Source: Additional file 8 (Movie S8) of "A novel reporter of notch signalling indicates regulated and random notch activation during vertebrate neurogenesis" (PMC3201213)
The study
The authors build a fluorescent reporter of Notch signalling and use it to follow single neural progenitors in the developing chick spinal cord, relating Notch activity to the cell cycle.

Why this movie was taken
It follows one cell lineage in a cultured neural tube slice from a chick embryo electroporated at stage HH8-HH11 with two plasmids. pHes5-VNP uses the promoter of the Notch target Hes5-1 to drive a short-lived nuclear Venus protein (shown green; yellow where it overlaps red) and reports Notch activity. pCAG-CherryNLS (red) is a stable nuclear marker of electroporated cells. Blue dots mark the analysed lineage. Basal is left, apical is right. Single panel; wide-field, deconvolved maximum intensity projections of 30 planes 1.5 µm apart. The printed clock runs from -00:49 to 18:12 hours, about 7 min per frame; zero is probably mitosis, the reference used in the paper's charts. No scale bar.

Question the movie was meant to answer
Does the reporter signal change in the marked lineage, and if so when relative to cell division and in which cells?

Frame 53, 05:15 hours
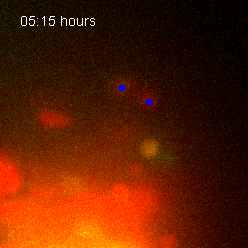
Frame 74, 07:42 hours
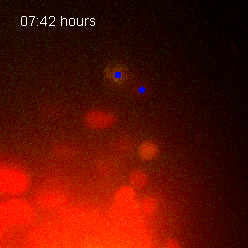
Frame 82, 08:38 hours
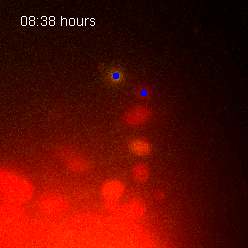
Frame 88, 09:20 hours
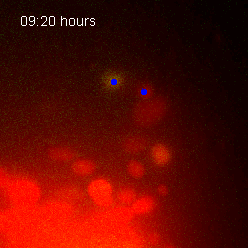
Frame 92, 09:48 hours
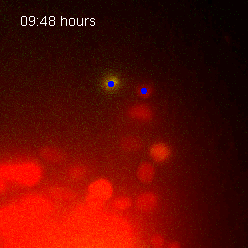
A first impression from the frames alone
Sisters take turns: Hes5-1 reporter rises in the basal sister first and in the apical sister about eight hours later, as the basal one wanes. Seen: the basal sister has trace Venus from about 04:47 and clear Venus by 06:11. The apical sister stays CherryNLS-only until a trace near 12:43, is clear by 14:07 and overtakes its sibling near 15:24 to 15:31. Basal Venus falls relative to Cherry from about 14:00. Inference: the asymmetry is one of timing, not of competence, because both nuclei eventually make Venus. The near-coincidence of one falling and the other rising suggests reciprocal signalling between sisters, or exposure to different Delta-presenting neighbours at different times. A snapshot at 11:19 would wrongly score this pair as one Notch-on and one Notch-off daughter.

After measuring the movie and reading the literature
Sister nuclei switch on Notch hours apart
In one pair of sister cells in a chick spinal cord slice, one turned on a Notch reporter about 5-6 hours after division and the other about 14 hours after; the source paper already reports this same pair, and nothing here shows that the sisters signal to each other.

The mechanism cannot be tested here: no ligand was imaged, no sister was removed, and there is one pair.

What is seen, in 1 of 1 marked pair, is a lag. Both daughters of a progenitor without convincing reporter signal carry only the red marker for hours. The basal one leaves its noise band at 5.0 h and is clear by 6 h; the apical one follows at 13.65-14.0 h. The apical nucleus is bright red at 10.4-13.2 h while its green is near zero, so it was in view and off. The reader's trace at 12:43 is noise, and the basal spikes are mostly focus.

The basal reporter does fall while the apical one rises. Divided by red, it goes from 1.85 at 13.2 h to 0.55 at 17.9 h. Overtaking is clear in the projection but only convergence in the authors' single-plane plot. Whether the fall is Notch switching off is untested. The authors warn that plasmid loss precludes routine use of this assay for termination. The basal fall is faster than in the two control daughters, but stages differ.

Do the sisters talk to each other? The result against my reading is that their levels oppose each other (r = -0.87) more than either opposes the one neighbour tracked (0.30, 0.17). The result against reciprocity is that short-term changes do not (r from -0.30 to 0.02), and two opposite trends in one pair always correlate. The neighbour re-rises slightly before the apical sister (half-rise 14.0 against 14.8 h), so a rise at that hour is not confined to the pair. Its later fade is weak evidence because its nucleus swells and dims. In S4 both daughters fall without a rising sibling; in S6 only one rises. I favour independent activation at different times, about 60 %, by inference.

For this pair, timing rather than competence is a fair description. It does not extend further: in 10 of the paper's 11 post-mitotic lineages only one sibling was seen to activate.

This is in the source paper. The text gives 6 h and 7 h later, Fig. 6C' plots it, Figs 7A and 8C place it, and the Discussion offers both mechanisms the reader proposed. Even falling and reactivating cells are mentioned. Only the coincidence of fall and rise is unremarked. Among other papers opened, mouse HES5 states lasting 6-8 h are nearest and fit an ordinary reading.

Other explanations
(1) Reciprocal signalling between the sisters, about 15 %. For: basal fall (from about 14 h) coincides with apical rise (13.65-14 h); ratio r = -0.87, and -0.80 to -0.85 in two other windows, not matched by the neighbour. Against: two opposite trends give a large negative r with n = 1; for six-frame changes sister r is only -0.30 to +0.02; the apical rise comes 8 h after the basal onset. 
(2) Another cause of the timing, such as intrinsic or inherited differences between the daughters, about 20 %. For: the paper raises unequal inheritance of apical and basal components. Against: nothing here tests it. 
(3) Focus, projection or tracking artefact produces the lag, about 5 %. For: the basal nucleus is dim and blurred around frames 34-54. Against: apical Cherry bright while Venus is zero, continuous red nuclei, same lag in the authors' non-projected data.
Separate question, the basal FALL only: plasmid loss, about 35 %. For: the authors say plasmid loss 'precludes the routine use' of the assay to monitor termination. Against: the basal Venus fall (-0.20 per hour) is faster than in the two control daughters after mitosis (-0.01 and -0.06); by ratio -0.31 against -0.09 and -0.17. The stages differ, so this is not decisive.

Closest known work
PMC3201213 (opened; live-imaging results and Discussion read): same cells, same movie, same lag, both mechanisms. Left over: only the unremarked coincidence of basal fall and apical rise, visible in Fig. 6C'. 
PMC8144840 (opened, passages): mouse spinal cord Venus::HES5 stays high or low for 6-8 h in local groups; similar time scale, but the passages compare no sister pairs and say sister synchrony cannot be ruled out. 
PMC6597611 (opened; no match for sister, daughter or sibling): HES5 fluctuations in single progenitors (abstract). 
PMC12663461, PMC8836802, PMC7679139 (not opened, abstracts only): asymmetric divisions and Notch in neural progenitors; none of these abstracts describes sisters activating in turn.

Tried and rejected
Repeated frames (none). Saturation (negligible in samples). Focus as cause of the lag (rejected), though it explains the basal spikes. Cell swap (not seen). Early apical Venus of 10-18 at 0-2 h is probably spill from the bright neighbour 24 px away, inference. Sister anticorrelation as proof of reciprocity (rejected: opposite trends in one pair, and it fails in six-frame changes). My earlier wording that the neighbour matches both events equally well is withdrawn: its late fade is confounded by swelling and dimming. Its fall and re-rise is a kind of behaviour the authors already mention.

